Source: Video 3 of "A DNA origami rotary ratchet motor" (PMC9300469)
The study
The authors build a pedestal with a triangular platform bearing three obstacles and a 550 nm rotor arm on a flexible pivot. They fix it to a coverslip and ask how the arm moves with and without a non-rotating alternating (AC) electric field.

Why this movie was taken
It tests field-axis orientation, using a four-electrode chamber. No cells are present. Left: raw TIRF video of one particle, whose rotor arm tip carries fluorescent dyes (bright spot); the yellow cross is the tracked tip position and the text label gives the field state ("off" when no field is applied). Right: cumulative angular displacement of the arm in degrees (axis ×10⁴) against frame number; dashed lines mark updates of the field axis, from 0° to 180° in 5° steps, one every 1.6 s (400 frames). The field is by default a 5 Hz, 20 V square wave. Recorded at 250 frames per second, 16,000 frames, 64 s in all; only a subset of frames is in the file. No scale bar.

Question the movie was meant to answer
Does the orientation of the AC field axis affect the rotor arm's motion, and if so how?

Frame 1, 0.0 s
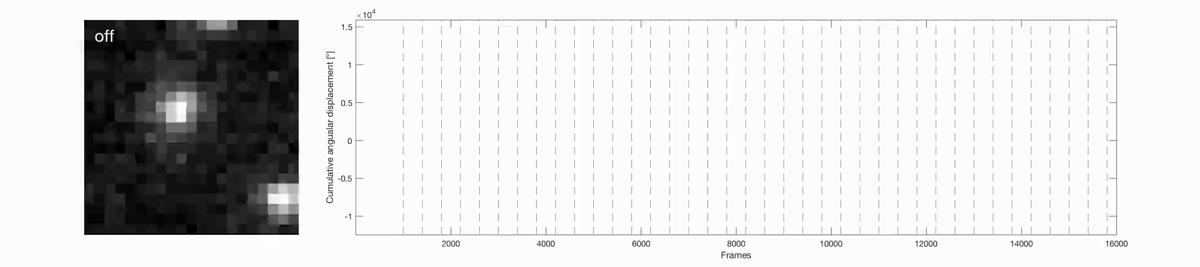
This is a single DNA-origami rotor with no cells. A pedestal fixed to the coverslip carries a triangular platform, and a 550 nm arm turns above it on a flexible pivot. Only the dyes at the arm's tip are visible, as one diffraction-limited spot, so the tip's position stands in for the arm's angle; the bright spots at the edges are probably tips of neighbouring rotors. Thermal collisions with water drive the arm, while the three obstacles should act as energy barriers, so that it dwells in a few preferred angles and hops between them.

DNA is negatively charged, so an AC field pushes the arm back and forth along one line. That field has no handedness and cannot by itself dictate a turning direction. Sustained rotation requires the combined landscape of rotor plus field to be lopsided. In a related origami rotor with two opposite energy wells, it is enough that the field axis is misaligned with the wells: the barrier on one side then drops in each half-cycle, and hops are rectified even if the rotor's own landscape is symmetric (PMC11066961). Turning the field axis in 5° steps tests whether speed or direction depends on how the push is aligned with that landscape.

The label reads "off" and the displacement trace is still empty, with the first axis mark at frame 1,000 (4 s). The arm is therefore undriven and presumably fluctuating thermally; one frame cannot show its motion. This opening stretch provides the baseline, where no persistent direction is expected.

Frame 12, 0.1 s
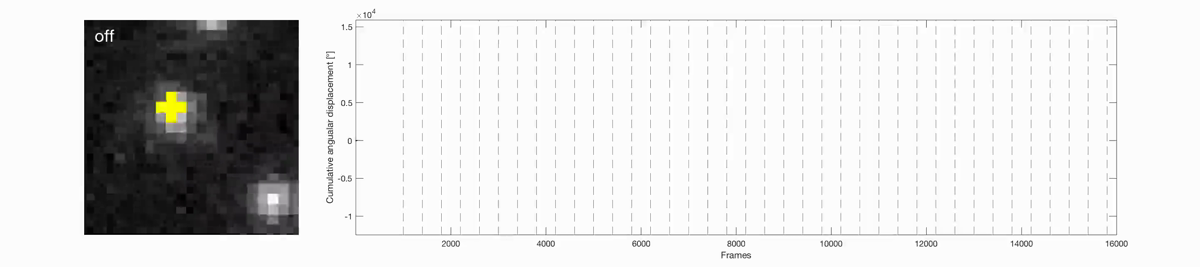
With the field still off, the arm shows no resolvable net rotation. Its tracked tip lies within about one camera pixel of the earlier spot, consistent with thermal jiggling inside one angular well between obstacles. A hop to another well should carry the tip around the pivot, and no such jump is evident between these two frames, although a quick hop and return between them would be missed. The neighbouring spot, probably another rotor, also shifts by about a pixel. Because both shift the same way, localization noise or a small common displacement could explain part of this as well as independent Brownian motion.

The displacement trace is not yet visible. Its axis spans more than 25,000°, so even one full turn (360°) would be barely noticeable. The plot is therefore suited to revealing sustained, many-turn rotation, and an apparently flat baseline would not mean that the arm is motionless.

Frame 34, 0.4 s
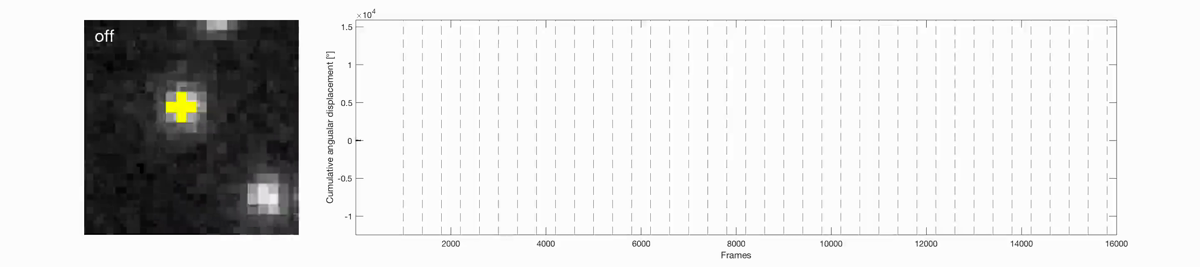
The undriven arm keeps wandering back and forth without building up rotation, as expected for rotational Brownian motion on a flexible pivot. Over about 0.3 s the tracked tip steps away by roughly a pixel at a time, then returns by about two pixels to near where it began.

The neighbouring spots, probably other rotor tips, move differently: at 0.3 s the nearer one shifts the opposite way along one axis, and the one at the edge moves differently again. That weakens the earlier suggestion of a shared displacement and favours independent thermal motion, with some localization error still included. The pivot is not marked, so these steps cannot be assigned to jiggling within one well or to a hop past an obstacle.

The displacement trace is just emerging as a short stub at zero. About 100 frames in, it shows no many-turn drift, but it is too short and too coarse to exclude a few turns.

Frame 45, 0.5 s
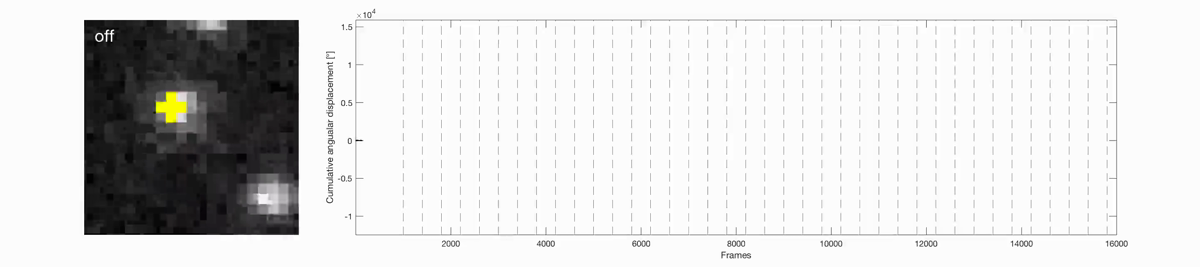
The undriven arm is still fluctuating thermally, with no sign of sustained rotation. Its tracked tip shifts sideways by about one camera pixel, no larger than the earlier back-and-forth steps. Even that may overstate the motion, because bright pixels remain beside the new tracked position, on the side it came from, and that edge of the spot has hardly moved. A small angular excursion, localization error, or tip movement during the exposure could all explain this, so it is not evidence of a hop past an obstacle.

The neighbouring spot, probably another rotor's tip, changes its internal brightness pattern while keeping nearly the same outline. It therefore gives no clear sign of a matching shift of the whole sample.

The displacement trace remains a short stub at zero. Roughly half a second into the four-second field-off period, the baseline shows no many-turn drift, but it is still too brief to rule out a slow bias.

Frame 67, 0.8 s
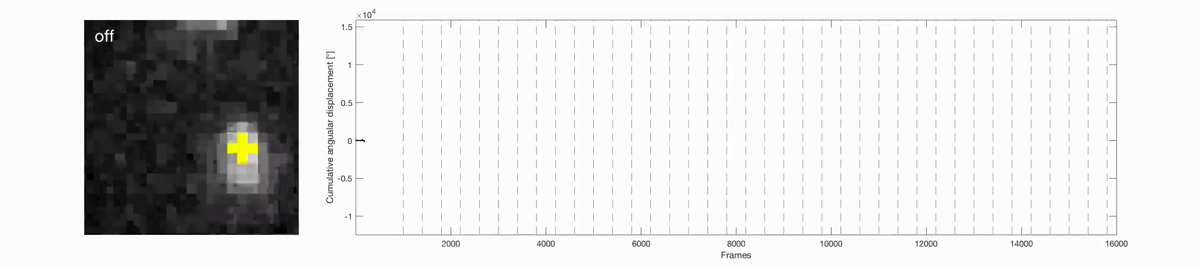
The undriven arm has now made its first large angular move. The tracked tip holds still until about 0.6 s, then by 0.7 s has relocated roughly eight camera pixels, far beyond the earlier one- to two-pixel jitter, and it stays there at 0.8 s. A long dwell, an abrupt relocation and a new dwell suggest a thermally activated hop past one or more obstacles, probably with no field needed. The old tip position has gone dark, so this is not localization error.

The lower neighbouring spot no longer stands apart. The tip's spot is now elongated toward it, so their signals probably overlap, and a tracking mix-up cannot be entirely excluded. The route and direction round the pivot also remain unresolved.

The displacement trace shows only a minute kink near zero, as expected when a fraction of a turn is drawn on this scale. One hop is not directed rotation, and the baseline remains without many-turn drift.

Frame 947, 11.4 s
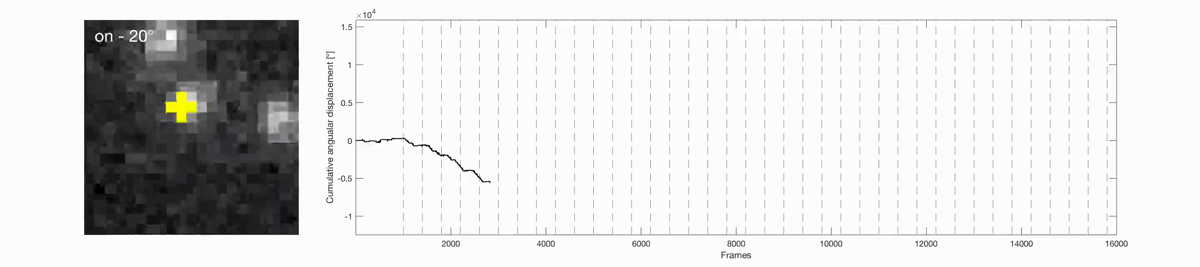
The AC field has turned a thermally wandering arm into a directional motor. Until 4 s the undriven arm swapped between two dwell sites on roughly opposite sides of the pivot: it returned to its first site near 1.7 s, crossed again near 3.0 s and stayed there. The net record wandered only about one turn, so the rotor probably has two preferred orientations and no bias between routes. The trace then bends downward close to field onset at frame 1,000 and reaches roughly −5,500° by the current frame, about 16 net turns in 7 s. The arm cannot be simply following the axis, which has turned only 20°. More likely, each field reversal tilts the landscape, and misalignment between axis and wells lowers the barrier on one side, so hops are rectified, as shown for a related two-well rotor (PMC11066961).

The rotation comes in runs and stalls. The steepest runs approach four turns per second, probably close to one turn per 5 Hz cycle. Stalls also begin within a constant axis setting, so angle alone does not set the pace. During the latest one the tip still changes position while the trace stays nearly flat, suggesting back-and-forth swings. Direction has not reversed from 0° to 20°; a larger axis change is needed to test that.

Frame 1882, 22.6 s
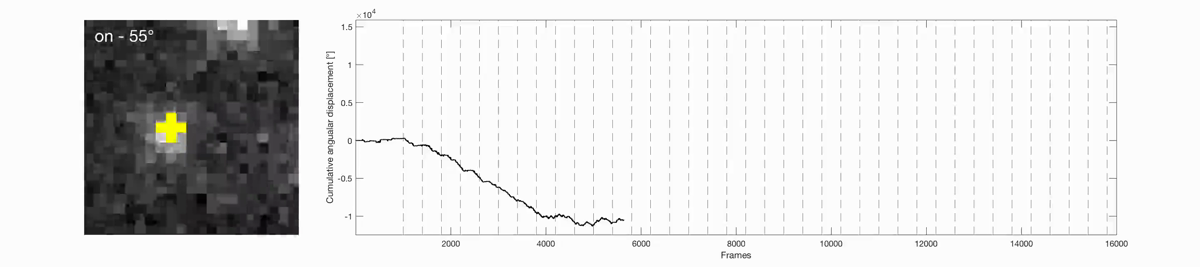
The arm has lost its directional bias as the field axis turned further, although the field still drives it. The trace kept falling to about −10,000° by roughly frame 4,000, at nearly three turns per second, while the axis moved from 20° to about 35°. From 40° to 55° it mostly wanders between about −10,000° and −11,200°, including a reverse run of nearly three turns in about a second near 50°.

The arm is not stuck: its tip still jumps across the pivot region within about a tenth of a second, and a neighbouring tip, probably another driven rotor, also switches between separate positions. The wandering also exceeds the roughly one-turn field-off drift.

Probably the axis now meets the obstacle landscape so that forward and backward hops are almost equally easy, leaving little to rectify. This supports orientation-dependent bias; a gradual change in the rotor itself is the alternative. If orientation sets direction, sustained reversal could follow at larger angles.

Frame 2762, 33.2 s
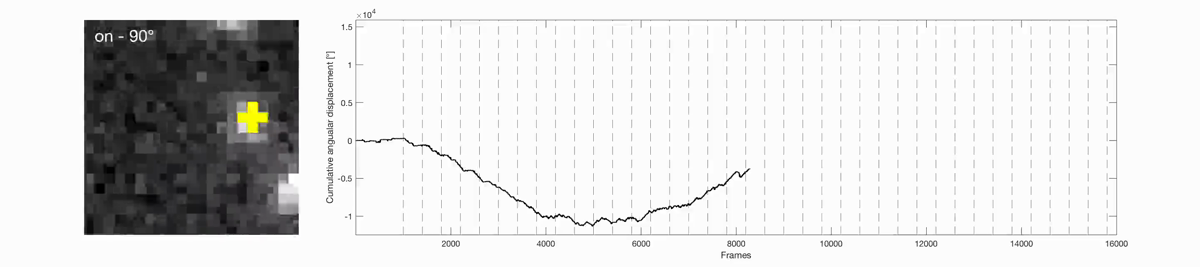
The arm has reversed and now runs as a motor in the opposite direction. After wandering until about frame 6,000, the cumulative trace climbs from roughly −10,500° to −3,800°, undoing about 18 turns. The climb is slower and uneven between 60° and 75°, then reaches nearly three turns per second between 75° and 85°, similar to the earlier forward pace.

The axis has stepped the same way throughout, so it cannot be dragging the arm round. The reversal supports orientation-set direction: the push probably meets the obstacle landscape so that hops in the other sense are now favoured. The drive remains stochastic, since the arm slips back about two turns within the 85° setting before climbing again.

The tip and a neighbouring spot, probably another rotor's tip, mostly shift sides together at 0.1 s intervals, as expected for a shared 5 Hz push. Gradual change in the rotor is less likely but not excluded; since 180° is the same axis as 0°, the original direction should return by then.

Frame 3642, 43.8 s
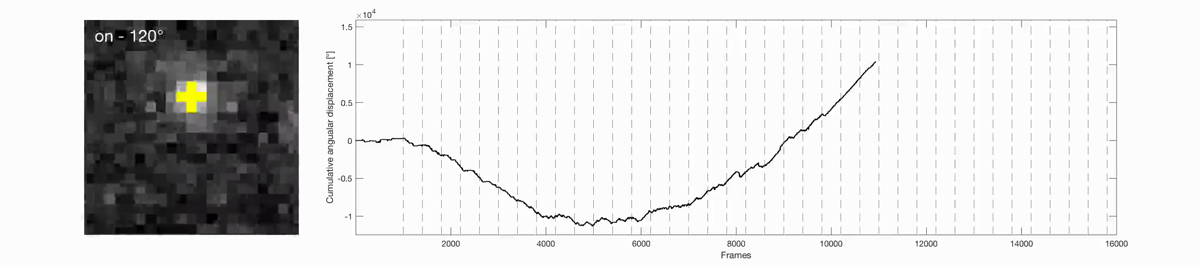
The arm has become a faster, steadier motor in its reversed direction. It gains about 14,000° over this interval, nearly 40 turns, cancelling all the earlier opposite rotation and ending near +10,400°. It stalls around frame 8,500, late in the 90° setting, then makes its fastest run at 95°, gaining more than eight turns in 1.6 s (about 5.2 turns per second). It runs unevenly through 100° and 105°, and from about frame 9,900, early in the 110° setting, the trace is almost straight at roughly 4.6 turns per second, faster than the sustained runs in the original direction.

That pace approaches one turn per cycle of the 5 Hz field. The tip mostly alternates between opposite sides at 0.1 s intervals, one half-cycle apart, so each field reversal probably swings the arm about half a turn in the same sense. The missing slips suggest that this alignment makes backward hops rare, so the field's switching, rather than slow thermal escape, sets the pace. In a related two-well rotor the ceiling is one turn per field cycle (PMC11066961), five per second here; the 95° run sits at or slightly above it, so a few extra thermal hops or misread angles may be included. Orientation control still predicts slowing and a return to the original direction toward 180°.

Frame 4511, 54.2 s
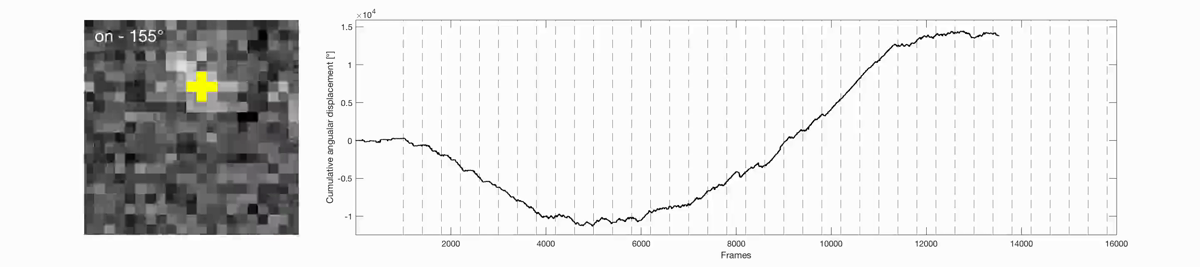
The arm has lost its directional drive again while still being pushed. The fast run persists through 125°, at about four turns per second, stalls at 130° and resumes only slowly to a peak near 14,400° around 145°. The arm then slips back about two turns and hovers near 14,000°. Its tip still jumps among several well-separated positions around the pivot, so the arm is not jammed; forward and backward hops probably now nearly cancel.

This is the slowing predicted from orientation control. The two balanced regions, near 50° and 145°, lie roughly 90° apart, the spacing expected if bias reverses twice within the axis's 180° period. Gradual change in the rotor therefore looks less likely.

The tip sometimes goes unmarked and stands out less from the noise, perhaps through dye bleaching, so missed turns could contribute to the plateau. Sustained motion in the original direction has not yet returned.

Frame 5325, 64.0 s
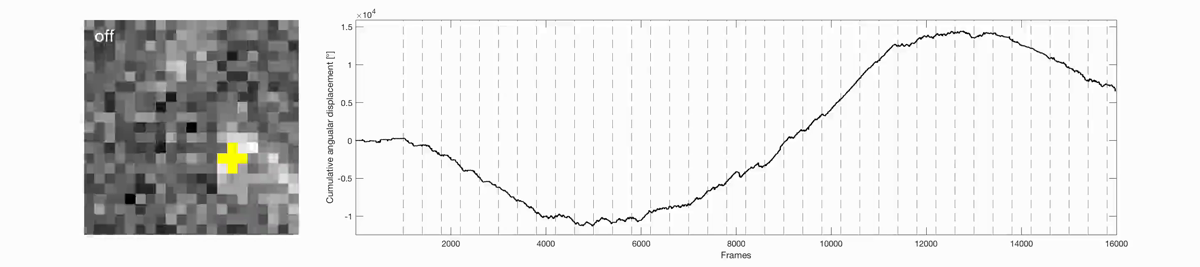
The arm has returned to its original rotation direction, completing the orientation test. Between roughly 155° and 180° the cumulative trace falls from about 14,000° to 7,400°, some 18 turns at about two turns per second, close to its average pace between 0° and 35°; it slows and wavers within the final 180° setting. Since 180° is the same axis as 0°, this recovery strongly favours orientation control over gradual change in the rotor: the axis probably sets which hops over the barriers are easier, and hence both direction and speed. One reversed and one original lobe per 180° is what two opposite wells would give; three identical barriers spaced 120° apart should instead repeat the bias every 60°.

The sweep still ends with net turns in the reversed direction, and the fastest runs were in that direction. The wells or barriers may be unequal, but turns missed while the tip was dim could add to the difference.

After the field goes off near 63.3 s, the tip stops alternating sides and stays mostly in one region, consistent with thermal wandering. The trace nevertheless drops by roughly two more turns. With the tip dim, often unmarked and overlapping a neighbour, tracking errors may explain this better than undriven rotation.

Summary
This single DNA-origami rotor becomes a motor when a directionless AC push acts on its charged arm. The arm probably sits in a landscape with two main wells on roughly opposite sides of the pivot; a field axis misaligned with them lowers the barrier on one side at each reversal and so rectifies the pushing into net turning. With the field off (0–4 s), the arm swapped between two roughly opposite sites near 0.7, 1.7 and 3.0 s and wandered by only about one net turn, as expected for thermal motion. From 4 to about 16 s (axis 0–35°), it rotated in the negative direction at two to three turns per second. Around 40–55° (17–23 s), it was driven but wandered with little net progress. It then reversed, slowly at first, reaching about 5 turns per second at 95° (34–36 s) and a steady 4.6 at 110–120° (40–44 s). It slowed from 130°, roughly balanced around 145–150° (50–54 s), then resumed the original direction toward 180° at about two turns per second. The tip stopped alternating sides when the field ended, near 63 s.

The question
Yes: axis orientation changes both the direction and the speed of this rotor. The 11.4 s frame shows negative rotation, the 43.8 s frame fast positive rotation, and the 64.0 s trace the return to negative. Balanced points near 50° and 148° lie a little over 90° apart, and the speed at each axis setting roughly follows one sine cycle per 180°. That is the response of a two-well rotor, in which speed varies as the sine of twice the mismatch between axis and wells (PMC11066961). A second rotor in the companion sweep gives the same curve, shifted in angle and starting in the opposite direction, as expected if each platform lies at its own angle on the glass. The axis turned only 180°, one way, while the arm made tens of turns both ways, so the arm was not simply following it. The movie answers clearly for this particle. It answers how only partly: the two dwell sites are seen, but the barriers are inferred, one sweep cannot exclude history effects, and late tracking is weak.

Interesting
First, the fastest positive setting reached 5.2 turns per second and the fastest negative one about 3, although averages over the whole lobes differ little (roughly 2.3 and 2.0). This may reflect unequal wells in this rotor; the companion rotor's two directions are nearly balanced, so it is not a general rule, and turns missed late may contribute. Measuring undriven angular occupancy for many rotors, then comparing it with their two speeds, would test it.

Second, the fastest runs reached about one turn per 5 Hz cycle, with the tip mostly alternating sides each half-cycle. The arm may be locking to the field. I am moderately confident. Locking need not hold at other frequencies: in two companion frequency sweeps, the rotors made about 2.1–2.4 turns per second at 10 Hz and 1.6–1.8 at 5 Hz, but almost none at 1 Hz, less than proportional scaling predicts. Perhaps slow switching leaves time for backward hops. Varying the frequency at 95–115° in this rotor would show where locking starts and fails.

Third, the positive lobe was lopsided: it rose slowly from 60° and stopped quickly near 130°. Stalls and slips also occurred at constant axis settings. The landscape may have several barriers, or the arm may switch between states; chance is possible because each angle lasted only 1.6 s. Longer holds, with angles swept backward and in random order, would separate these explanations.

